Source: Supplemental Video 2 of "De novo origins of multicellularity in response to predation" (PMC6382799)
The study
The authors kept outcrossed populations of the unicellular green alga Chlamydomonas reinhardtii for 50 weekly transfers, with or without the filter-feeding predator Paramecium tetraurelia, then isolated strains and compared their life cycles.

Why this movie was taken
It is one of a set of time-lapses, one per strain, used to describe how each strain grows and reproduces. This one shows a strain from control population K1, kept without predators; from the order of the videos it is probably K1-06, but it could be K1-01. No predators are mentioned in the filming set-up. Cells are in liquid TAP medium in a 96-well plate, viewed near the centre and bottom of the well at 200x. The image is a single greyscale panel of what looks like transmitted light, with no fluorescent marker described. The methods give one image every 30 min for 72 h; the file has 133 frames, about 105 distinct, so the exact time per frame is uncertain. No clock or scale bar is visible in the frames supplied; C. reinhardtii cells are about 10 µm across.

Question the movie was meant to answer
How do cells of this strain grow, divide and release offspring, and what do the offspring look like and do afterwards?

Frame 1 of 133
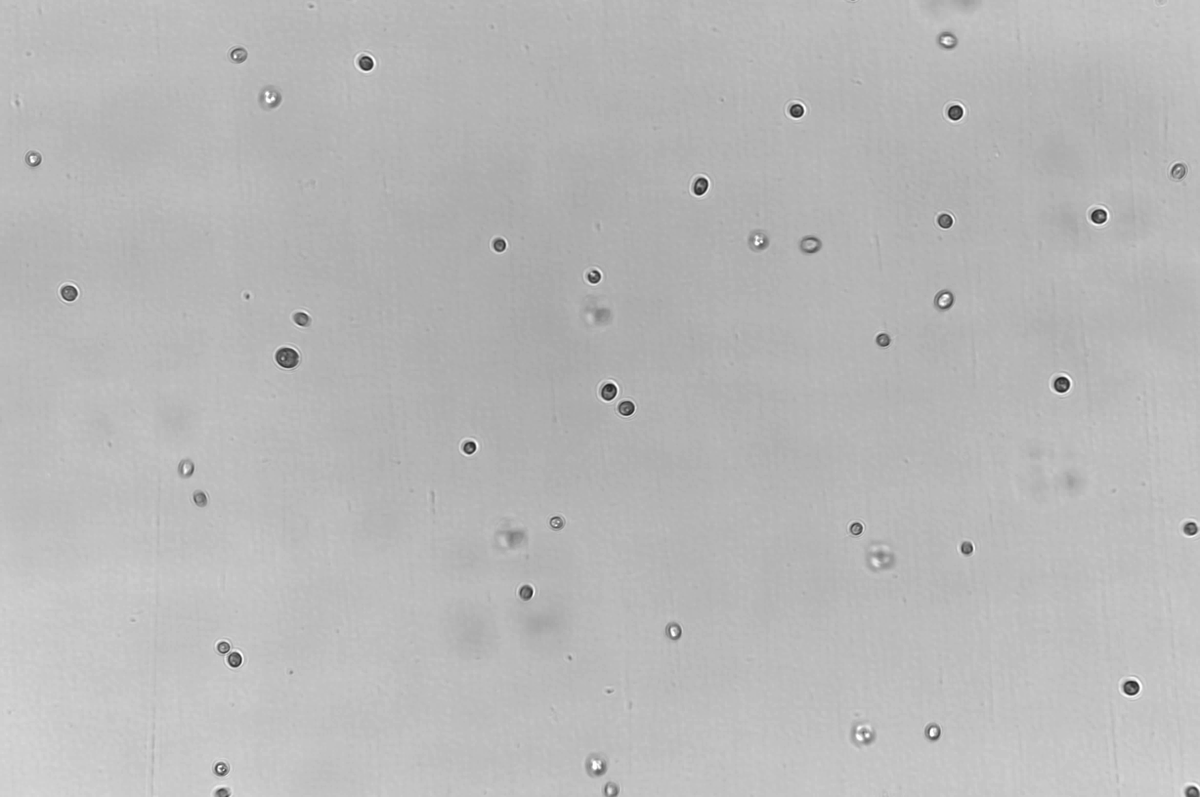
The population is starting as sparse, mostly solitary vegetative *Chlamydomonas* cells, with plenty of open medium to grow into. Each cell normally holds one large cup-shaped chloroplast, a nucleus, a glycoprotein wall and two flagella; the dark, rounded bodies here probably owe their contrast to absorption by chloroplast pigment and refraction at the cell edge, while flagella are not resolved.

In TAP, cells can grow on both light and acetate. In this species a cell typically enlarges several-fold in G1, then divides by multiple fission: rapid rounds of division inside the mother wall yield 2, 4, 8 or more daughters, which secrete a lytic enzyme to hatch, regrow flagella and swim off. If daughters fail to separate, they remain as clusters, a trait that can matter under filter-feeding predation. This strain evolved without predators, so the movie tests whether its offspring still disperse as single cells.

The cells already differ in diameter, suggesting an unsynchronised population at different points in growth, with one notably large cell perhaps nearing division. A few lie in pairs, which could be recent sisters or chance neighbours. Blurred, lobed bodies may be small groups or single cells above the focal plane. One frame cannot show who is swimming.

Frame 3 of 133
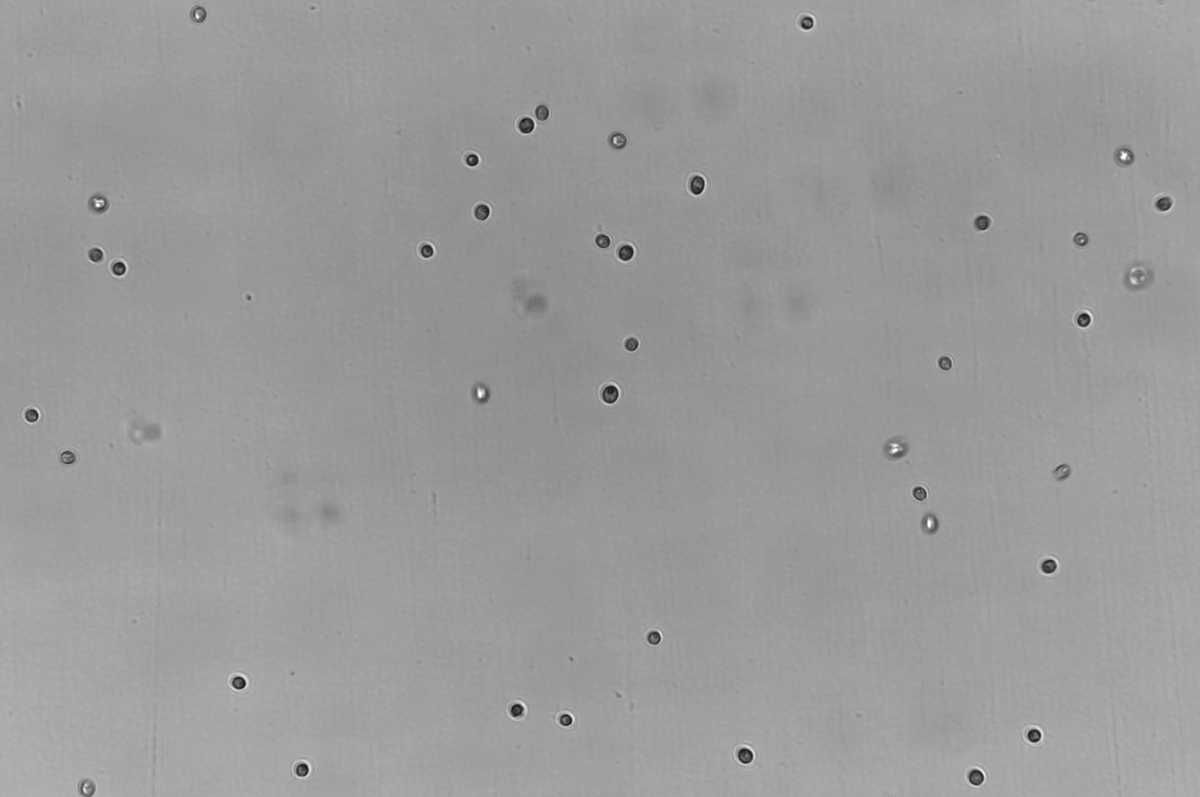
Most of these cells are motile and free of one another, so the population is redistributing as single swimmers while visible growth or division has yet to begin. Almost every cell occupies a new place in each image, while marks on the well stay fixed, so the field itself has not shifted. In other work *C. reinhardtii* swims at roughly 100 µm/s by beating its two flagella, fast enough to cross this view in seconds, so individuals cannot be followed at this sampling. Convection could contribute, but flagella-driven swimming is the likelier main cause.

Two fairly large cells in the upper-middle and centre stay put. They may be adhering to the plastic by their flagella, or may have lost or resorbed them, as cells do before division; neither has cleaved. The central one's close neighbour has gone, so that pair was not durably joined. The largest cell from the start has also left its place, and its fate is unknown.

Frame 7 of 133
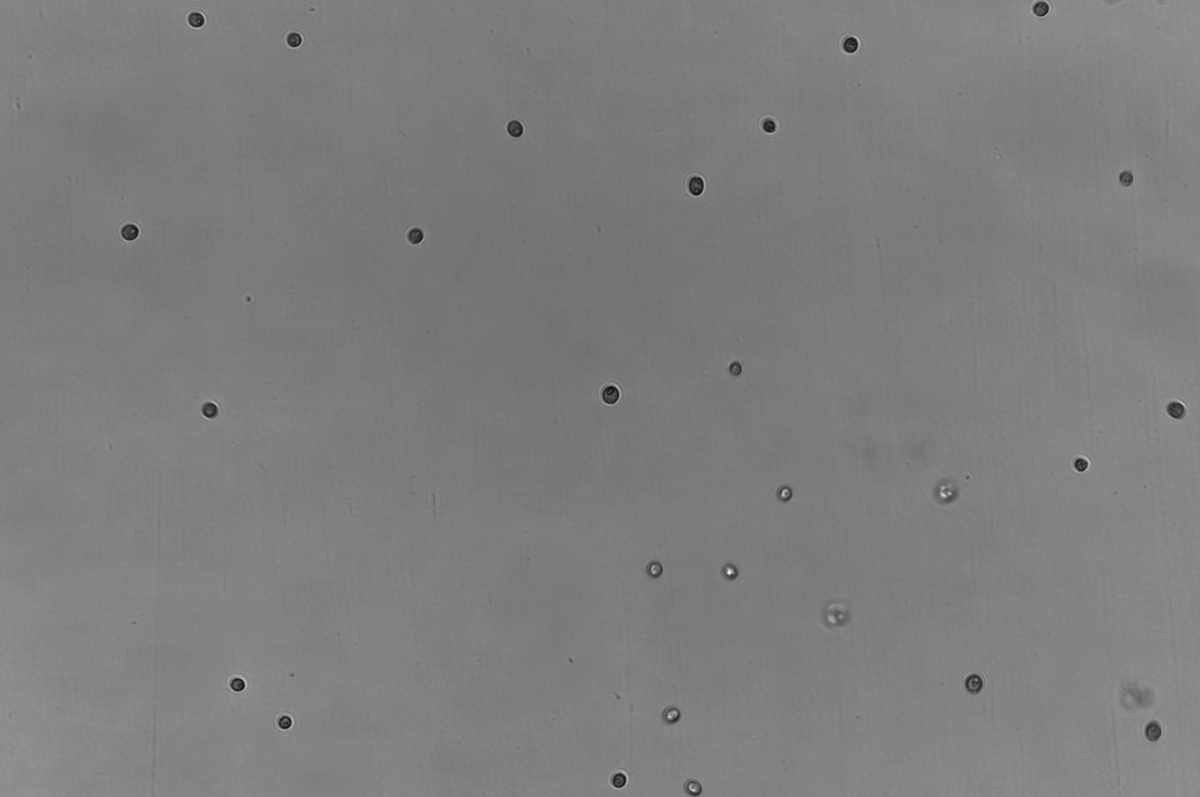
The population is still reshuffling by swimming, with no cleavage or hatching visible. In focus, cells remain single and similar in size, and nearly all change places between images. The fall from about three dozen cells to two dozen reflects traffic through a thin focal layer: numbers drop and rebound in between, so it is no evidence of death. If frames are about 30 min apart, this is some two hours, short for a G1 in which cells must at least double in volume before committing to divide.

The two larger settled cells have held position without furrowing. A smaller cell, which settled at the lower left at the start of this interval, has also stayed put. All three widened by about 2 to 3 per cent in diameter, which would be slow G1 growth, although the changing illumination makes so small a gain uncertain. Staying put is therefore not limited to large cells, so flagellar adhesion is as plausible as pre-division flagellar loss.

The blurred four-lobed bodies recur in the same orientation, so they are probably defocused swimmers and not clusters.

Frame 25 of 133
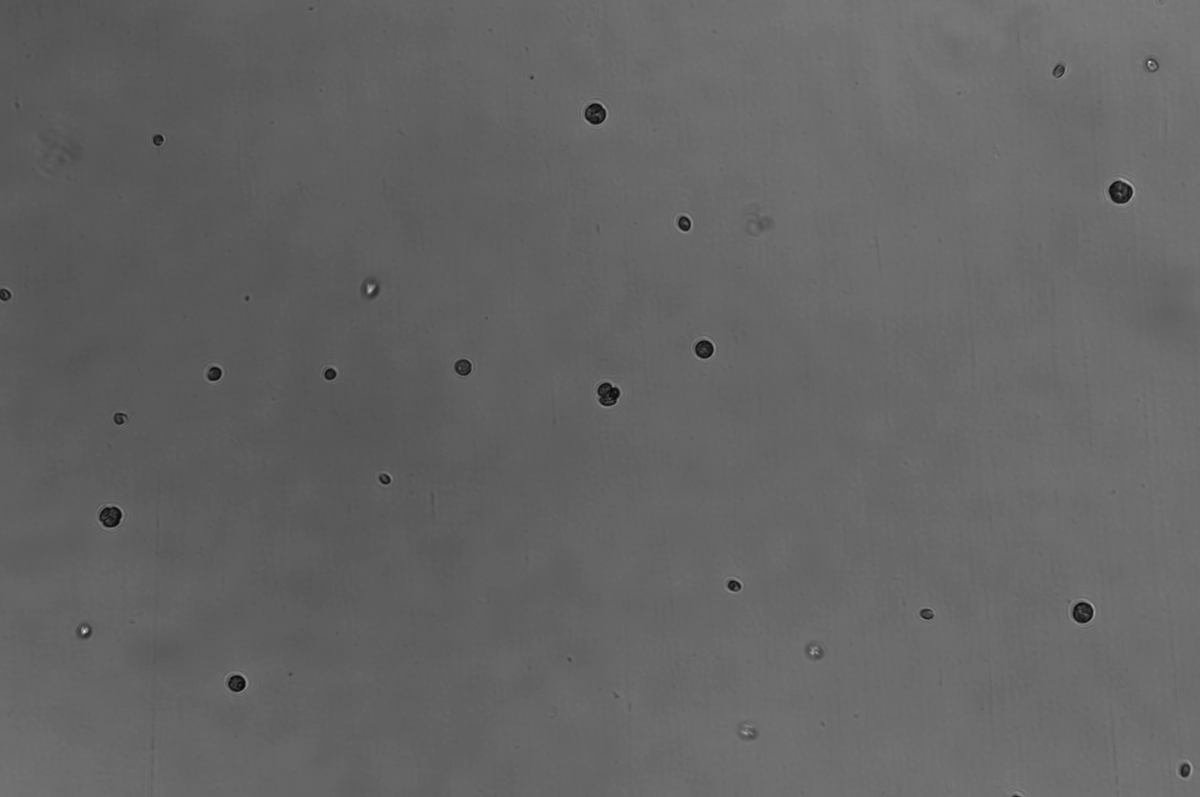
The population has moved from growth into division. The central settled cell enlarged in place as a single body, cleaved about a third of the way through the interval, showed four lobes a few images later, and has stayed a tight group, probably of four daughters, ever since. Its fixed position argues against swimmers aggregating. Repeated cleavage without growth between rounds best explains the lobes. The long wait that followed, about ten images, probably covers wall and flagellar assembly before hatching, though whether the mother wall still encloses the daughters is unresolved.

Several other cells are now clearly larger than any in the previous image; one at the left was notched two images ago and is now lobed, so it is cleaving too. Cells smaller than most earlier ones have also appeared, probably daughters hatched elsewhere, although no release was caught. The lower-left settled cell has nearly doubled in volume and remains undivided, so division is unsynchronised.

The upper-middle settled cell left early without dividing, favouring reversible adhesion over pre-division flagellar loss in its case. Whether the central daughters will separate or stay clustered remains open.

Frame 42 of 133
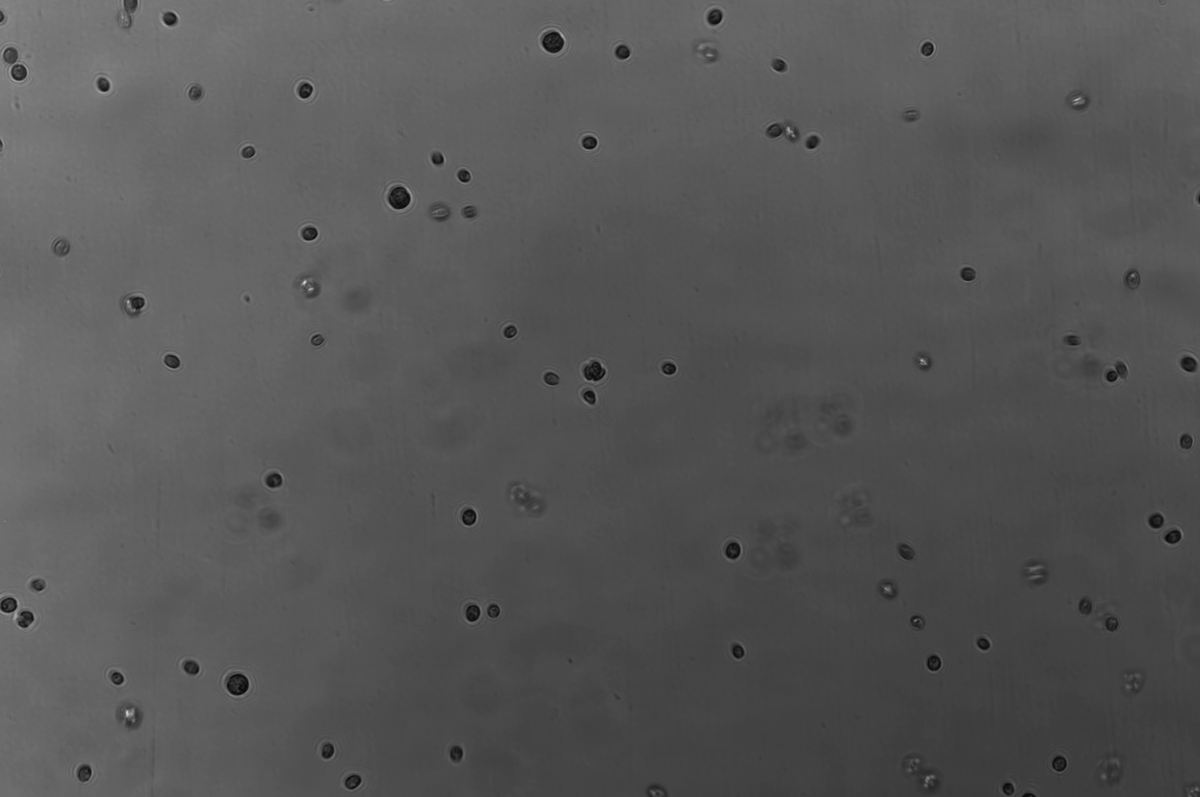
The first round of multiple fission is now releasing single daughters, and release is quick. The central group was intact in the last image and opened into at least three bodies in the very next one. A large mother settled at the lower right became lobed in place and was still compact in one image; in the next, about five small cells lay within a few cell widths of its site, and they soon dispersed. Cells in view have risen from about twenty to more than seventy, mostly small, oval and separate. A focal shift or settling may inflate that count, but hatching best explains both greater number and smaller size.

A cell that settled beside the old central site grew there as a single body by roughly half in volume, then became lobed in place, so it is cleaving in turn. It was large for a newborn, so it may be a passer-by instead of a daughter. The small cell beside it arrived separately and has not divided.

The lower-left settled cell has doubled its volume again without cleaving and is now larger than the central cell was when it divided. Its prolonged G1 could yield a larger brood.

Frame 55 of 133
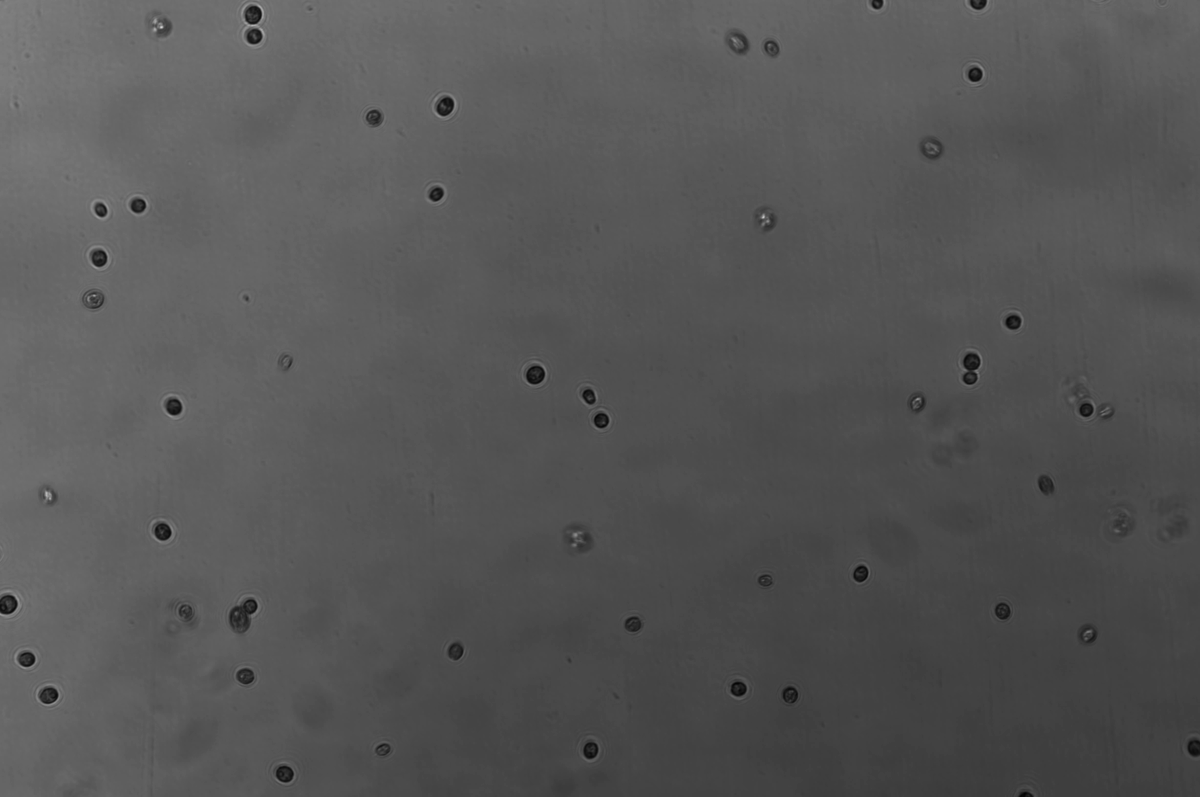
The long-growing settled cell at the lower left has now finished its own multiple fission. It showed a first furrow early in the interval, was many-lobed one image later, held as a compact rosette of about eight lobes for several images, and then vanished from its site between one image and the next, leaving nothing there. Rapid hatching followed by swimming best explains that, although the rosette could have been carried off intact. From settling to first furrow it grew nearly fivefold in volume, at a rate no lower than the central cell's, so it made more daughters by starting small and growing longer. In other work, the fold growth of the mother sets the number of divisions [PMC2955706]. The wait between lobing and disappearance probably covers wall and flagellar assembly before the mother wall is digested. The small cell and lobed body now nearby arrived afterwards and are probably unrelated.

The central lobed group also came apart within one image interval, leaving one small cell nearby and its long-standing small neighbour, so sisters again failed to stay clustered. Cells are now fewer in this plane but rounder and often larger than newborns, suggesting daughters have entered the next G1. The gradual fall in number probably reflects swimmers leaving focus; no cells are seen dying.

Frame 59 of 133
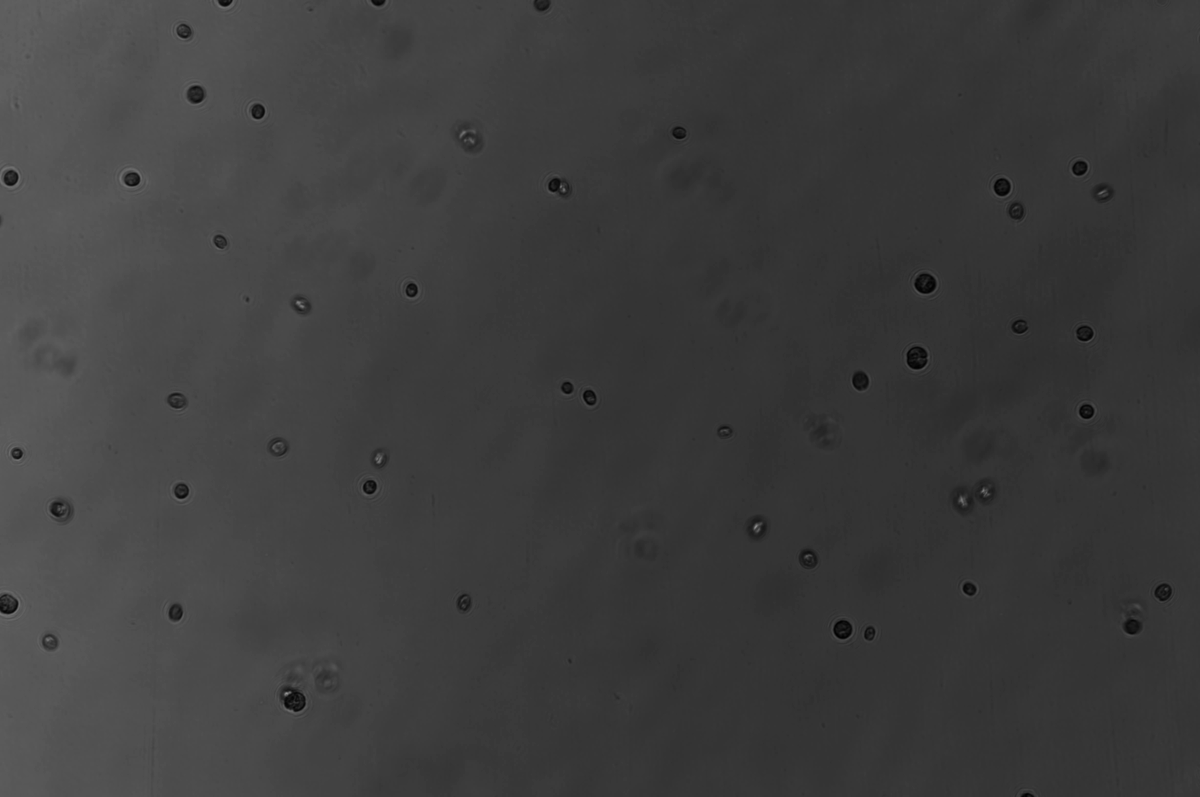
The population is now mostly single daughters in their next G1, and a few cells are reaching cleavage again. Two notably large, round cells have appeared right of centre. The lower one carries a dark line across its middle, probably a cleavage furrow, with both halves held inside one smooth outline, as expected for a first division within the mother wall. Both cells arrived only at the end, so their growth happened elsewhere, and swimming, settling or convection could have brought them. The knobbly body at the lower left is also new and could be a dividing cell or an overlap of neighbours.

Three settled cells, at the left edge, in the centre and at the right, held position. The left-edge cell, the largest, enlarged slightly; the other two changed little. The central one is the small neighbour left beside the vanished lobed group, still undivided. Its close companions kept changing, so they look like passers-by, not attached sisters. Cell numbers fluctuated without a clear trend, and the overall darkening is illumination, not added pigment.

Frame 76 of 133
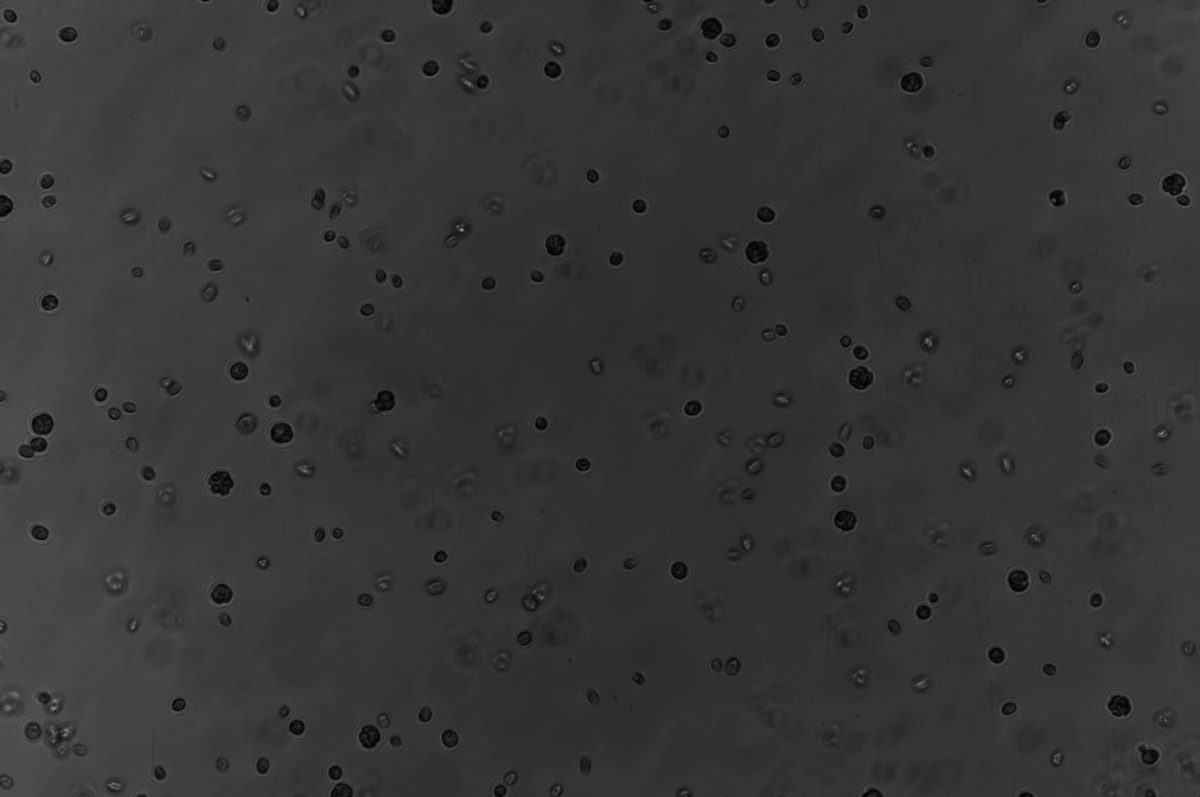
The population has passed through a second, partly coordinated wave of multiple fission. Large, lobed mothers became common first. Small oval cells then rose steeply late in the interval, and the cells in view are now several times more numerous. Out-of-focus cells have multiplied too, so hatching explains the rise better than a focal shift, although settling may add to it.

Settled cells show the steps directly. The left-edge cell furrowed at the start, became a many-lobed rosette and was gone within about seven images. The cell at the right, after roughly doubling its volume since it settled, split into two lobes; these rounded up and moved apart as two cells, a brood of only two. A third settled mother near the centre became lobed, then was replaced in one image by several small cells close by. These broods came apart at different times, so the wave is only loosely synchronous.

About a dozen or more lobed mothers remain among the newborns. Most small cells are separate, supporting dispersal over lasting clusters.

Rosettes also appear in new places between images. Dividing cells normally lack working flagella, so convection probably contributes more to the reshuffling than I first suggested.

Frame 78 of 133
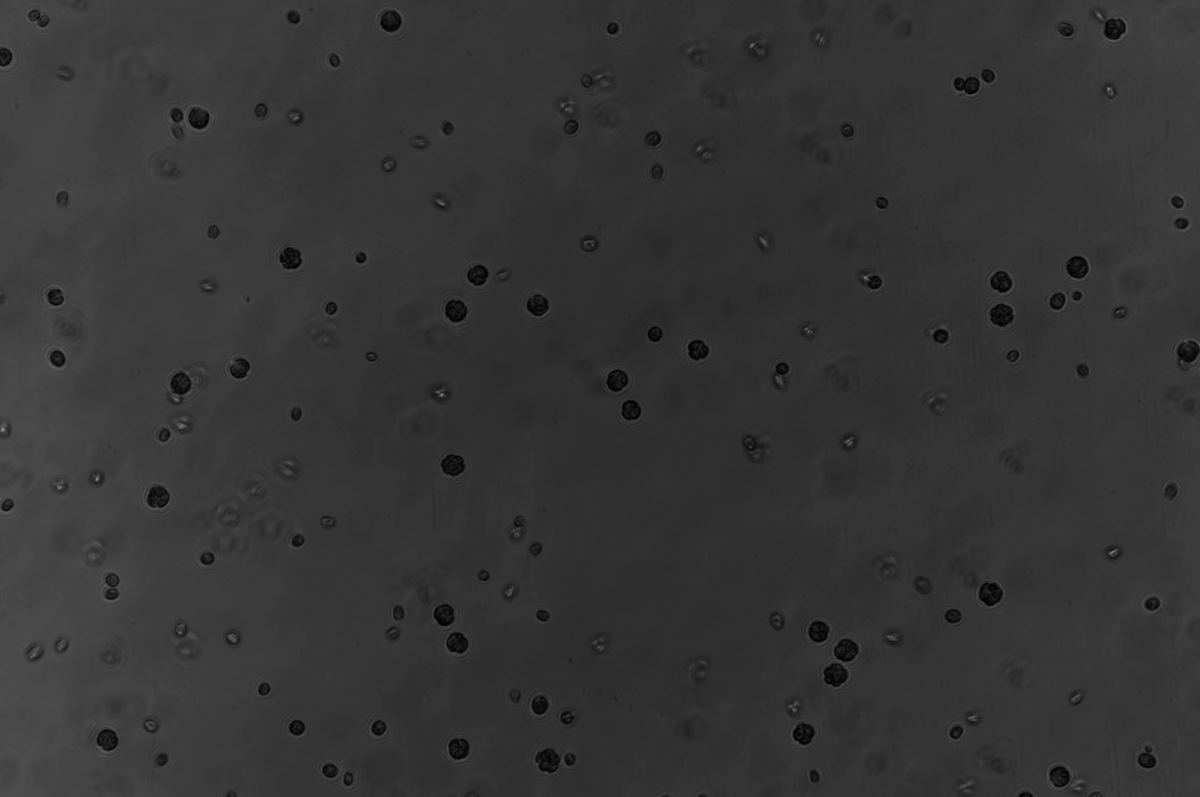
Multiple fission continues, and mothers still carrying their broods now stand out: large, mostly lobed bodies have risen to about two dozen while small daughters have become markedly fewer. The newborns cannot have grown into these mothers over so few images, so the two changes probably have separate causes. Daughters with working flagella are likely swimming out of this plane, while heavier, flagella-less mothers settle into it; large cells already present may also have cleaved. Nearly all rosettes have changed place, which fits convection, and there is no sign of death or of daughters rejoining.

One settled cell, left of centre, gives firmer evidence of cleavage. It was round, then slightly larger with internal structure, and is now notched while holding its place, probably a first furrow, though an overlapping neighbour cannot be excluded.

A second cell, near the lower right, has also stayed put, but the small cell beside it changed position, so the two are not firmly joined. No rosette was caught opening.

